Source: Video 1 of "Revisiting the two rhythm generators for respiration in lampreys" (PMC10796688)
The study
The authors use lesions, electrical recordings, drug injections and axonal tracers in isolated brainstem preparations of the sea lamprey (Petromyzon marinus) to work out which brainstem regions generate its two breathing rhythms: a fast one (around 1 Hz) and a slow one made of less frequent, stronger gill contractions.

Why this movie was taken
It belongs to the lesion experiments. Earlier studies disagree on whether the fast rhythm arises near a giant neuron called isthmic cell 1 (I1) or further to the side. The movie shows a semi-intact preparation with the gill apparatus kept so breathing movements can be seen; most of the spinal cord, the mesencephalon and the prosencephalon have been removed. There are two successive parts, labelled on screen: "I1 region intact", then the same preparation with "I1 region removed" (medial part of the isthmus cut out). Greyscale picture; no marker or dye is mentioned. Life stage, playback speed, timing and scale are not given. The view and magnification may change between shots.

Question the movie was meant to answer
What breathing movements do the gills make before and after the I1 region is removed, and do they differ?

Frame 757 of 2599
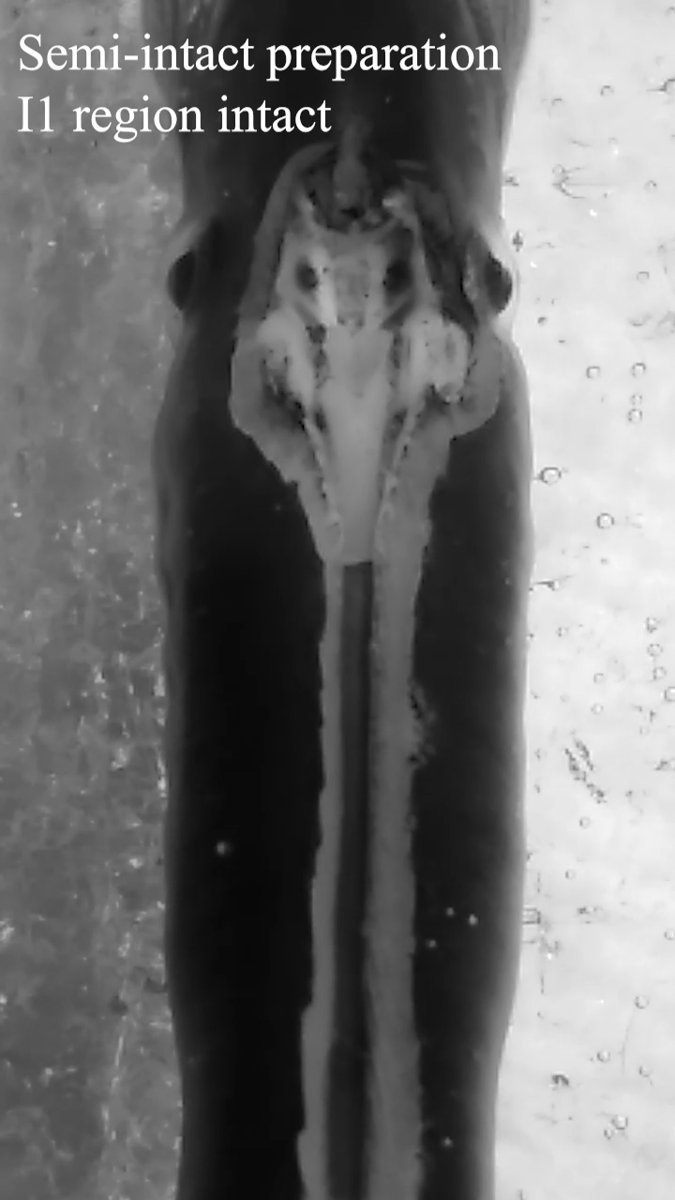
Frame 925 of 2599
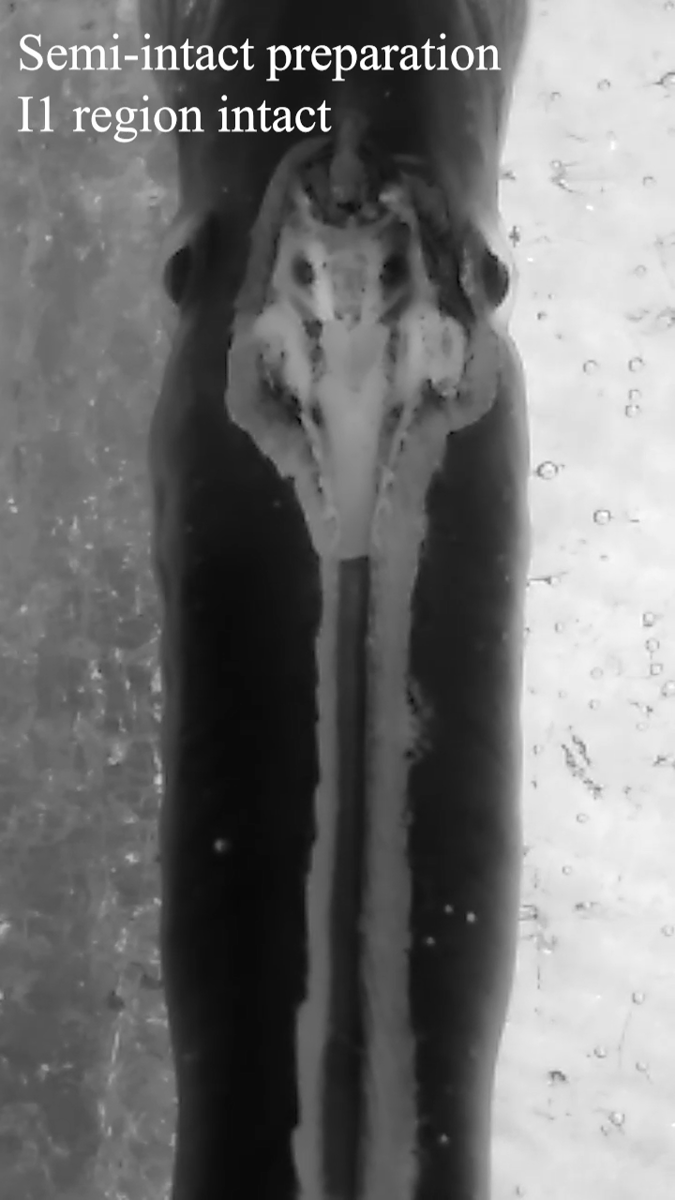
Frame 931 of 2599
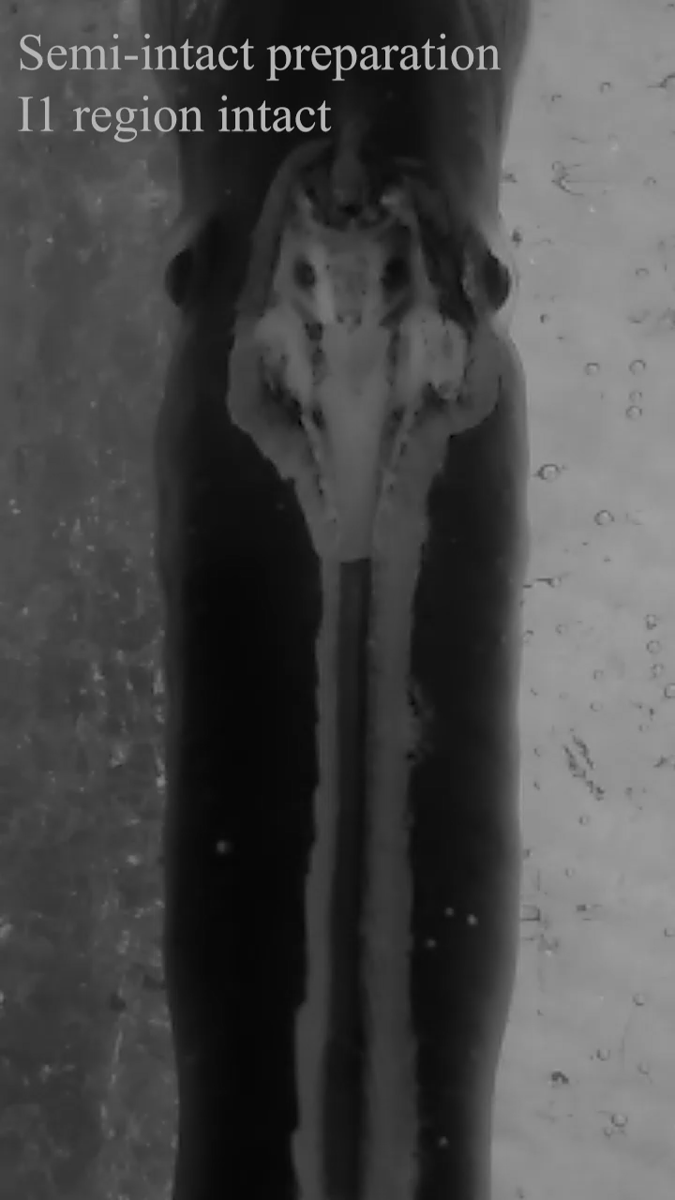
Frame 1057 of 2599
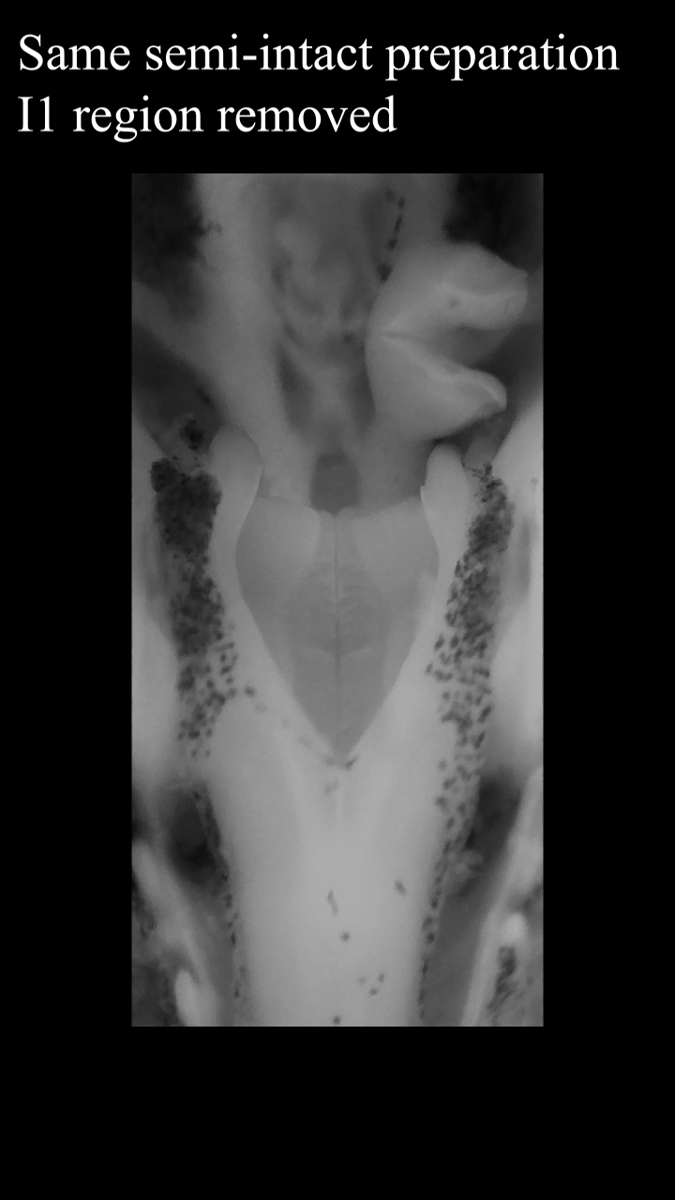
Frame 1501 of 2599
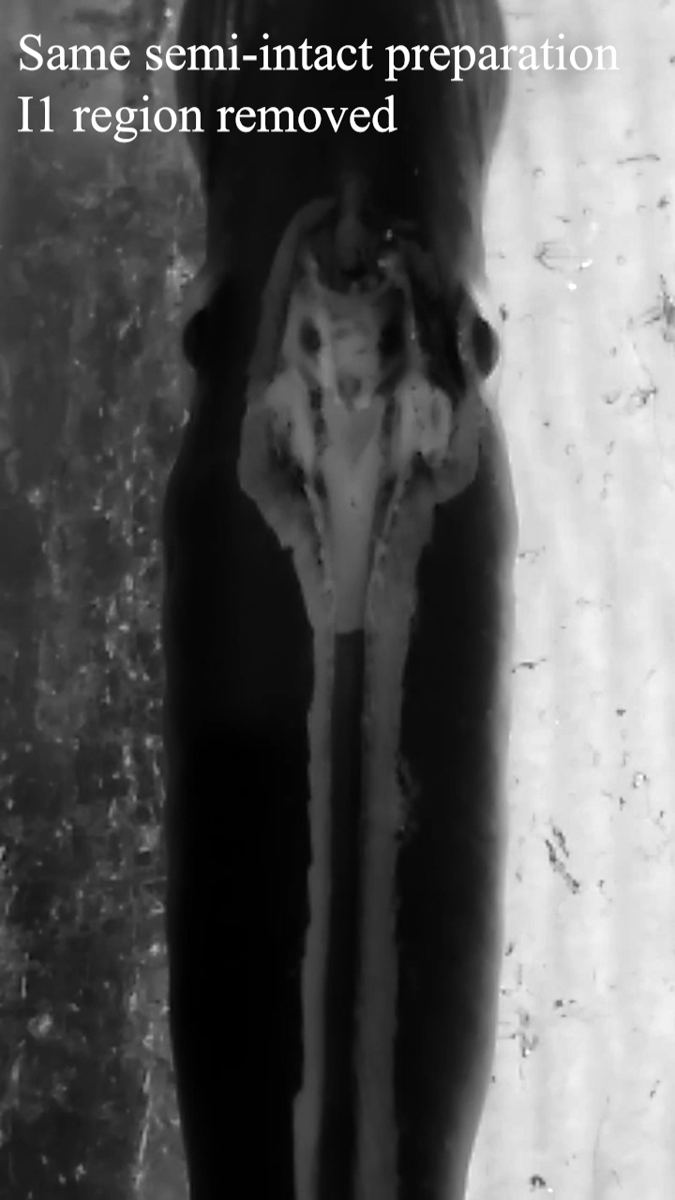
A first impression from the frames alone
After the medial cut, fast breaths are slower and confined to the front gills. Seen: compressions come about every 12 frames and reach well back along the gill area before the cut, but about every 18 frames and mainly behind the eyes afterward. The mid-gill wall outline also varies between indented and nearly straight in the intact frames (for example 641 against 857), while it stays almost straight in the sampled post-lesion frames. Yet the strong contractions at 2166-2201 still reach far back, so the rear motoneurons and muscles remain usable. Inference: the medial isthmus does not generate the rhythm but may supply excitation that sets rate and brings rear vagal motoneurons to threshold. The darker image, changed pose, possible change in playback speed, and surgical depression are alternatives.

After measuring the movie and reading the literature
After brain cut, only front gills keep breathing
In one lamprey preparation filmed before and after the middle of its isthmus was cut out, the ordinary fast breaths afterwards moved only the front of the gill region, although strong occasional contractions still moved the wall further back; the cause is untested.

A lamprey's ordinary fast breath should squeeze most of its gill basket. In this one preparation, after the middle of the isthmus was cut out, it moved only the front. Why is untested: there is no sham cut, second animal or paired front-and-rear recording.

I registered the head in every available frame and tracked the gill wall. On the right side, mid-gill moved inward in 19 of 19 sampled breaths before the cut, 4 of 4 in an earlier stretch, and 0 of 26 after it. The front still moved 3-5 px afterwards, against 5.7 px before, with its peak further forward. The left wall is noisier: 5 of 12 before, 0 of 1 earlier, 0 of 21 after.

The obvious artefacts fail. Darkening the first part to match the second leaves its mid-gill movement intact, and an artificial 1 px movement added to post-cut breaths is recovered in 10 of 10. Strong contractions at 2161-2206 moved the same wall by up to 5.7 px, in 6 of 9 frames. That control is imperfect: three frames show no inward mid movement, the tail swings too, and the caption mentions struggling.

Breaths also came less often, about every 18 movie frames instead of 12 in two of three post-cut stretches; the third had no clear period. Sampling is coarse and playback speed unknown. The paper already reports the slowing for this video. Its figures of the experiment show vagal-nucleus traces, and I found no statement about how far back the gills moved.

The likeliest reading is that the lesion weakened the drive carrying each fast breath to the rear gills, while the slow generator could still recruit them. The anatomy allows it: cells near I1 are labelled from the vagal motor nucleus, and the paper cites single cells there reaching the pTRG and the respiratory motoneurons. Slowing alone may not explain it, because caudal vagal bursts survive a much slower rhythm when the isthmus is present.

But the reader's stronger claim, that the medial isthmus itself brings rear vagal motoneurons to threshold, is not shown. Vagal bursts persisted after such lesions in five isolated brains, and anaesthetic at I1 left vagal bursts. The cut spans almost the whole ventricle at the front of the trigeminal nucleus, so the lateral generator may have been trimmed, and surgical depression remains a serious rival.

The observation stands for this animal; the cause is open. Front and rear vagal rootlets recorded together, with sham cuts and recovery time, would settle it. Older lesion papers I could not open may already describe it.

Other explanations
1. General or time-dependent depression after surgery: about 30%. For: one animal, no sham, elapsed time unknown, irregular post-cut rhythm. Against: front breaths and strong contractions persist.
2. Damage to the pTRG rather than loss of medial tissue: a version of the main explanation, not separable here. For: the cut spans nearly the full ventricle at the front of nucleus V. Against: lateral labelled cells were spared in the histology of the recorded brains.
3. Damage to caudal vagal rootlets or gill nerves: about 15%. Against: the mid and rear wall moves in strong contractions, both sides narrowing. Limits: those frames are captioned 'some struggling', the tail also swings, and 3 of 9 show no inward mid movement, so body-wall muscle may contribute.
4. Optical artefact from exposure, roll or pose: about 5%. Against: darkening and injection tests, three thresholds, no-scaling check. Remaining: pose is about 7% longer and a roll cannot be ruled out; the left wall is noisier.
5. Other causes, including mechanical change of the gill basket: about 5%.
Compatible with any of these: the surviving front movement may be velar, hyoid or first-gill (V/VII/IX). Changed playback could explain the rate but not the spatial pattern.

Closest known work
PMC10796688 (source, opened) is the nearest: same preparation and movie; it reports persistence and slowing of the fast rhythm and vagal bursts after the lesion. What is left as new is how far back along the gills each breath reaches.
PMC10098025 (opened, passages on respiration) and PMC9124768 (opened, lamprey passages): reviews of locomotor control and the MLR; no lamprey gill recruitment in the passages shown.
PMC10546875 (bullfrog brainstem sections) and PMC10333404 (suprapontine influence in neonatal rodents): abstract openings only; related themes, different animals and outputs.
Cited in the source but not opened because searches did not return them: Kawasaki 1979, Thompson 1985, Russell 1986, Gariépy 2012b. An earlier report of partial gill movement could be there.

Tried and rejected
- Rate from peak intervals alone: breaths last about one 5-frame sample, so some are missed; used spectra plus the first reader's grid.
- Recovering frames between kept ones: view_frames returns the nearest kept frame.
- Uniform weakening of all breaths: rejected, front excursion is largely preserved.
- Darker lighting or insensitive tracking: rejected by darkening and injection tests.
- Wrong axial alignment: rejected, same counts without scaling.
- My own earlier 12 px strong-contraction figure: withdrawn, inflated by tail swing; raw maximum 5.7 px.
- Recovery or run-down of rear movement within the post-cut part: none seen (0 of 9, 0 of 7, 0 of 10).
- Post-cut windows left out for camera or body movement (1506-1575, 1816-1870, 2206-2300): their few front excursions >1.5 px show no inward mid movement (0.1 to -0.8 px).
- Left wall as an equal measurement: supportive only; before the cut it shows mid movement in just 5 of 12 breaths, and 0 of 1 in the earlier stretch.

